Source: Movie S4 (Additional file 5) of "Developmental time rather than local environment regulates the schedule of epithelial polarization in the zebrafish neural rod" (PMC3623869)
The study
The authors ask what sets the schedule of cell polarization and of specialized cell divisions while the zebrafish neural tube forms from a solid rod. They use cell transplants, gel cultures and temporary blocks of cell division.

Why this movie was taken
It belongs to a test of whether neural cells measure time by counting divisions. Embryos were injected with p53 morpholino to reduce cell death, treated with aphidicolin and hydroxyurea from 6 to about 11 hpf to block division, then washed. Cells are predicted to be one or two divisions behind, on their 14th or 15th instead of the usual 16th (a '14th/15th cycle embryo'). Membrane-GFP (green) shows cell outlines and H2B-RFP (red) shows nuclei and chromosomes. Blue dots mark the cells being followed. Live confocal imaging, single panel, one frame every 5 min, 12 frames. The text places such imaging at neural rod stage, about 15-17 hpf; exact start time, view and scale are not given for this movie.

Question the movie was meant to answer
In an embryo that has missed divisions, how do the marked cells behave, in what position and orientation relative to the midline, and where do they or any daughters end up?

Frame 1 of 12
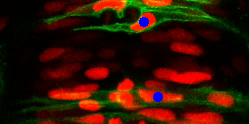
The zebrafish neural rod is a solid primordium in which left and right progenitors meet at a midline before any lumen opens. Each progenitor stretches from the basal edge toward the midline. In normal embryos, cells divide near the midline across the rod, leaving one daughter on each side with mirror-image apical polarity [PMC2791883]. Here the S-phase block should have cost cells one or two divisions. If cells count divisions, this behaviour should come late; if they follow developmental time or tissue cues, it should still occur on schedule.

An unlabelled neighbour beside the upper followed cell is already dividing this way. Two spheres, outlined by membrane-GFP of the cells around them, lie side by side across the rod, each with a thin, faint H2B-RFP plate at right angles to the line joining them. This is probably late anaphase or telophase, and it places the midline between the spheres, in the middle of the tissue.

Most other nuclei are elongated across the rod. The upper followed nucleus lies just right of the midline, compact and bent around one of the spheres, so the dividing neighbour may be shaping it. The lower one is long, tapered and clearly farther to the right. Neither shows a metaphase plate or separated chromosomes, so both are probably before division, though a single frame cannot show whether they are approaching mitosis.

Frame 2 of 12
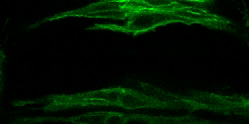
The progenitors stay stretched across the rod, with their bodies widest near the presumed midline and thin processes reaching toward both basal sides. H2B-RFP is absent from the whole field, along with the tracking dots, while membranes remain intact; this is a missing channel, not nuclear loss, so chromosome state cannot be judged here, and the dividing unlabelled neighbour can no longer be followed.

Membrane-GFP shows a broad, unlabelled cell interior where the upper followed cell had its bent nucleus, bounded by a short membrane running roughly along the midline. The body may be swelling ahead of mitosis, but its long processes persist and no cleavage furrow is evident. Near the lower followed cell, a lens-shaped body bulges close to the midline. It could be that cell with its nucleus moving inward, or the neighbour whose nucleus already lay there. Below it, two rounded outlines sit side by side across the midline and could be another sister pair, although their shape alone does not establish mitosis. Division of the followed cells therefore remains undemonstrated, though they have clearly kept their cross-rod orientation despite the earlier block.

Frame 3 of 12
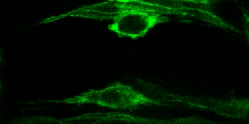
The upper followed cell has almost certainly entered mitosis, rounding up at the presumed midline within five minutes. Its body is now a nearly closed oval, with membrane-GFP concentrated in thick clumps at the two ends that face the basal sides and small protrusions around its edge. The clumps probably hold membrane gathered in as the long processes shortened or thinned, while cortical actomyosin tension and internal pressure rounded the cell. Thin tethers could persist outside this optical plane. This supports the earlier suspicion that the cell was swelling before mitosis.

The lower cell body has also become thicker and shorter near the midline, but it keeps tapering processes on both sides, the left one thinning to a thread that reaches almost to the basal edge, so it seems less advanced. Neither cell shows a furrow, and without H2B-RFP the chromosome stage and spindle orientation are unknown. The paired outlines below have flattened, as sisters re-elongating would, or left focus. Rounding at the midline despite missed divisions fits timing by tissue or developmental cues, though two cells cannot establish the schedule.

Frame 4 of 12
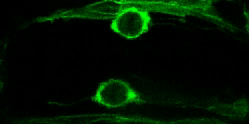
Both followed progenitors now appear to be in mitosis. The lower cell has caught up, changing within five minutes from a spindle-shaped body with tapering arms into a near-sphere, about one frame behind the upper cell, which has itself become almost circular. Such fast rounding fits a contracting mitotic cortex working with rising internal pressure.

The lower cell's arms have collapsed to short stubs, and membrane-GFP has gathered at the two ends facing the basal sides, as in the upper cell. Threads remain on both sides, but they behave differently. The left one now stops well short of the basal edge, so it is retracting or leaving focus. A fainter one on the right leads to a broad, labelled foot at the basal edge, and similar fine threads run from the upper cell's right end. In normal embryos, the daughter that stays on its own side may be connected to its basal surface by a thin process throughout this division [PMC2791883]; the right-hand threads are candidates, though they could belong to neighbours.

Neighbours in view remain elongated, so rounding is specific to these cells at this moment. Neither has a furrow, and without H2B-RFP their chromosome stage and spindle orientation remain unknown.

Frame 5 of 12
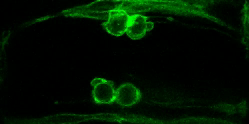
Both followed progenitors have divided within this five-minute interval. Each sphere is now a pair of similar-sized daughters, side by side across the rod, so the spindles probably lay along the left-right axis and the furrows close to the presumed midline. This is the orientation that, in normal embryos, puts one daughter on each side. Here it matches the unlabelled neighbour that was dividing at the start, and neither daughter has yet extended away.

The cells rounded about a frame apart but cleaved in the same interval. The polar membrane-GFP clumps have shrunk, while the upper pair's shared boundary is now intensely labelled, perhaps from folded or newly delivered membrane at the furrow. Blebs bulge from the outer side of one daughter in each pair, probably where the polar cortex yields to pressure as the furrow contracts. The lower cell's left thread has faded and its beaded end has drawn inward, but the right thread still links that side to the labelled foot at the basal edge. A lasting tether is therefore better supported on the right than on the left. A thin bridge may still join the sisters, and chromosome separation remains inferred without H2B-RFP.

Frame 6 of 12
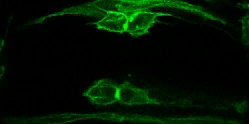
The two sister pairs are leaving mitosis and re-elongating away from each other toward opposite basal sides, while staying attached near the presumed midline. In five minutes, the spheres have become tapered bodies with pointed outer ends, and fine spikes project from both upper daughters. As mitotic cortical tension falls, actin-driven protrusion probably takes over, and the large blebs are gone.

The two sides of the lower pair are rebuilding differently. The right-hand daughter tapers straight into the thread that persisted through division and still ends in a foot at the basal edge, so it may be refilling an old process. The left thread has disappeared, so the left-hand daughter has no visible track ahead of it and may be growing a new process.

The sisters have also flattened together. The lower pair's narrow contact is now a broad, straight membrane-GFP-rich interface, probably as adhesion spreads after cleavage. In normal embryos, Pard3 gathers near this interface during midline divisions [PMC2791883], but membrane-GFP cannot report polarity. The positions already look mirror-symmetric despite the missed divisions, although neither daughter's final side is yet settled.

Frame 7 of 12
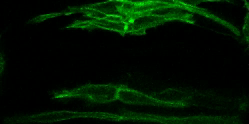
Both sister pairs are rapidly rebuilding the bipolar arrangement of neural progenitors: each daughter lengthens toward its own basal side while its inner end stays anchored beside its sister. Within five minutes all four outer tips advance by roughly the diameter of the rounded mother cell, and the bodies slim into wedges as cytoplasm and membrane probably move into the growing arms. The sister interfaces barely shift, so this is outward extension from a fixed contact near the presumed midline, not migration of whole cells.

The right-hand arms follow the course of the faint threads seen through division, and a thread still lies ahead of the upper one, separate from the neighbour's process. This favours tether re-use there. On the left, the lower daughter grows into the region its mother's thread had already vacated, so its arm is probably new, although a thread out of focus would be missed.

The lower interface has dimmed and lengthened, while membrane-GFP at the upper one is concentrated in two spots, possibly retained cleavage membrane. Mirror symmetry is now clearer despite the missed divisions; apical polarity remains untested.

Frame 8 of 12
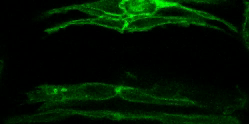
All four daughters keep lengthening toward their basal sides while their inner ends stay joined at the presumed midline, but growth is now uneven. The lower left and upper right daughters advance most, by around two thirds of the rounded mother's diameter. The lower left ends in a broad, frayed front, probably actin-driven exploratory protrusion, whereas its sister gains about half as much, as a narrow tip. The upper right arm has grown along roughly the course of the thread, strengthening the case for tether re-use there.

Two bright membrane-GFP bodies, one ring-like, now sit in the lower left arm. They are probably internal vesicles, perhaps endosomes recycling membrane, although folded surface membrane could look similar.

The upper interface remains strongly labelled, while the lower one is concentrated in a spot. A faint spot in the cell below lines up with both, suggesting a shared midline specialization, though membrane-GFP cannot show apical identity. Above, a brightly labelled neighbour now has a rounded body beside the midline, possibly another progenitor entering mitosis.

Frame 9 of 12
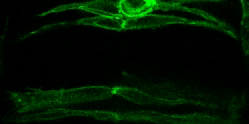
All four daughters are still growing back toward the basal sides, now with arms long enough to nearly span the tissue, while their sister contacts stay close to the presumed midline. The upper left daughter gains most, its blunt tip becoming a long, fine process. Its sister's arm, which had followed the old thread, now meets a neighbour's process near the basal edge, so both the thread and the neighbour could be guiding it there. The lower left daughter keeps a broad, forked front with fine lateral spikes, whereas its sister advances as a faint, narrow tip, so basal extension can take more than one form.

The large membrane-GFP bodies have left their earlier position. A smaller spot lies near the front, possibly membrane carried outward, though they could have left focus.

Above, the bright neighbour has become rounder, with a strongly labelled rim, supporting mitotic entry. Its body touches the midline but lies mostly to its right. No furrow is visible. If confirmed, this would add to the divisions of the two followed cells and of the unlabelled neighbour seen at the start.

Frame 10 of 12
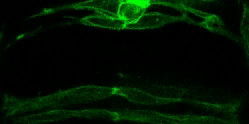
The lower sister pair has now nearly restored a full bilateral arrangement: its daughters form two end-to-end columns spanning the rod, still joined near the presumed midline. The right-hand daughter has caught up, its faint, narrow tip becoming a continuous arm with a frayed end close to the basal edge. That end lies where a labelled foot persisted through division, so the daughter has probably reconnected with or refilled an old basal ending, though membrane-GFP cannot show attachment.

The upper daughters keep their contact, but their bodies are now lens-shaped beside it, with thinner arms, probably as the soma settles around the nucleus. The left arm reaches farther outward and carries a bright swelling, perhaps membrane in transit or a growth-cone-like expansion. On the right, where the arm meets its neighbour's, a large ring-shaped membrane body has appeared; it could be a vacuole, an enclosed bleb or cell debris.

The bright neighbour's rounded body has pushed toward this pair, denting the right daughter. In this plane it is about a third narrower than before and more angular, with intense membrane-GFP above it; cleavage or a change of plane is possible, but no furrow or separated daughters can be resolved. Sister contacts and the spots between and below them stay roughly aligned, supporting a shared midline despite missed divisions.

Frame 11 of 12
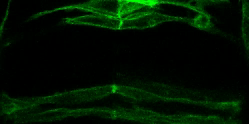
The sister contacts are sharpening into a shared midline boundary. The upper pair's contact, skewed while the bright neighbour pressed on it, is now a short, straight interface, and the right daughter has lost its dent. The bright neighbour is no longer round: it has become a wedge tapering outward from the midline, so it has probably left mitosis or moved out of this plane. A cell of matching shape faces it across a membrane that continues the sister interface, but that cell holds several times less membrane-GFP and a dim cell already occupied its place while the neighbour was round. Sisters should share label about equally, as both followed pairs do, so these two are probably unrelated cells meeting at the midline. The neighbour's own division remains unproven here.

In the lower pair, the oblique contact has condensed into a compact, upright membrane-GFP focus, probably as the inner ends narrow and junctions gather. The cells below show a similar short line beneath it. Both lower daughters still span to flared outer ends, and neither has left its side. The upper left body has lengthened, though its far process and swelling have faded, perhaps out of focus. The ring-shaped body persists on the upper right arm. Bilateral organization is emerging despite the missed divisions; apical polarity remains untested.

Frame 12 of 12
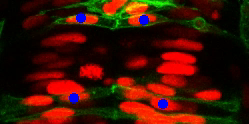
Both followed progenitors have each produced two nucleated daughters on opposite sides of the tissue midline. With H2B-RFP and the tracking dots back, each sister pair has one marked nucleus on either side of its shared contact. This supports the chromosome separation inferred earlier. The nuclei are elongated and fairly smooth, as in interphase, and have settled away from the contacts, farther in the lower pair, while the inner ends remain joined.

Many unmarked nuclei lie on either side of a sparsely occupied central strip that lines up with the sister contacts, strengthening the midline identification. Two nuclei also flank the boundary above, but the right one lies in brightly labelled cytoplasm and the left in a cell with about a quarter of its membrane-GFP, so they are probably not sisters and do not show that the bright neighbour divided. The ring-shaped body on the upper right arm holds only faint H2B-RFP, and a small, bright H2B-RFP fragment lies near it, which makes debris from a dying cell plausible. One coarse-textured nucleus left of the midline may be condensing chromatin for another mitosis.

These cells therefore made bilateral, midline-crossing-type divisions despite the earlier block, which fits timing by developmental time or tissue cues better than strict division counting. The movie alone cannot verify cycle number, normal timing or apical polarity.

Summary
Neural rod progenitors span the solid tissue, then round up and divide near its midline, so a single division can supply both sides. At 0 min an unlabelled neighbour was already dividing across the midline, with a thin chromatin plate in each half. Both followed cells then looked interphase-like, with nuclei to the right of where the sister contacts later formed. The upper cell had rounded by 10 min and the lower by 15 min, both near the midline, probably through cortical contraction and rising pressure. By 20 min each had cleaved across the rod into left and right daughters. From 25 to 45 min the daughters re-extended toward opposite basal sides while their inner ends stayed together, so they rebuilt bilateral columns by outward growth from a shared contact. A bright neighbour was round at about 35–45 min, but its division was not shown. At 55 min H2B-RFP confirmed one interphase-like nucleus on each side of both contacts. The followed cells' chromosome movements went unseen because only membrane-GFP was visible in between.

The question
The movie clearly answers how the marked cells behave. Both rounded near the midline (frames 3–4), divided with the cleavage plane along it (frame 5), and left sisters on opposite sides, joined at the centre (frames 6–12). Both nuclei began to the right (frame 1), and for the lower cell a thin thread to a right-hand basal foot lasted through division (frames 4–6). Each left daughter is therefore probably the crossing product, though the mothers' processes reached both sides. The movie only partly answers the counting question. Midline-crossing-type division evidently does not require every earlier division, if the block worked as intended. Cycle number, normal timing and apical polarity are not shown, and this movie has no unblocked control. A transplant movie from the same study, made at 15–18 hpf, shows a similar sequence of midline division and daughters on both sides.

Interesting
1. The two sides may rebuild differently. On the right, threads persisted through mitosis and the daughters' arms followed them (frames 4–10). On the left, the lower cell's thread retracted or faded and was gone before its daughter advanced with a broad, frayed front (frames 4–8). This fits a staying daughter keeping a basal tether [PMC2791883] and a crossing daughter building a new process. Confidence is moderate, since threads can leave focus or belong to neighbours. Sparse labelling with fast 3D imaging, then laser cutting of one thread, would test it.

2. The lower sister contact shrank to about half its length within ten minutes (frames 7–9) and stayed roughly aligned with the upper contact and a focus in the cells below. In normal rods, N-cadherin concentrates in the furrow of these divisions and sisters later stay attached by their corners [PMC7774892], so these may be early junctions; cleavage remnants are the alternative. The alignment is fairly secure, the identity uncertain. Cadherin, Pard3, ZO-1 and midbody reporters would distinguish them.

3. Ring-like membrane bodies appear in growing arms (lower left in frame 8; upper right in frames 10–12). The upper one contains faint H2B-RFP and has a bright chromatin fragment nearby, which favours debris from a dying cell there; the lower ones could be endosomes or folded surface. Confidence is low. Rab reporters, a surface-dye pulse and a cell-death marker would help.

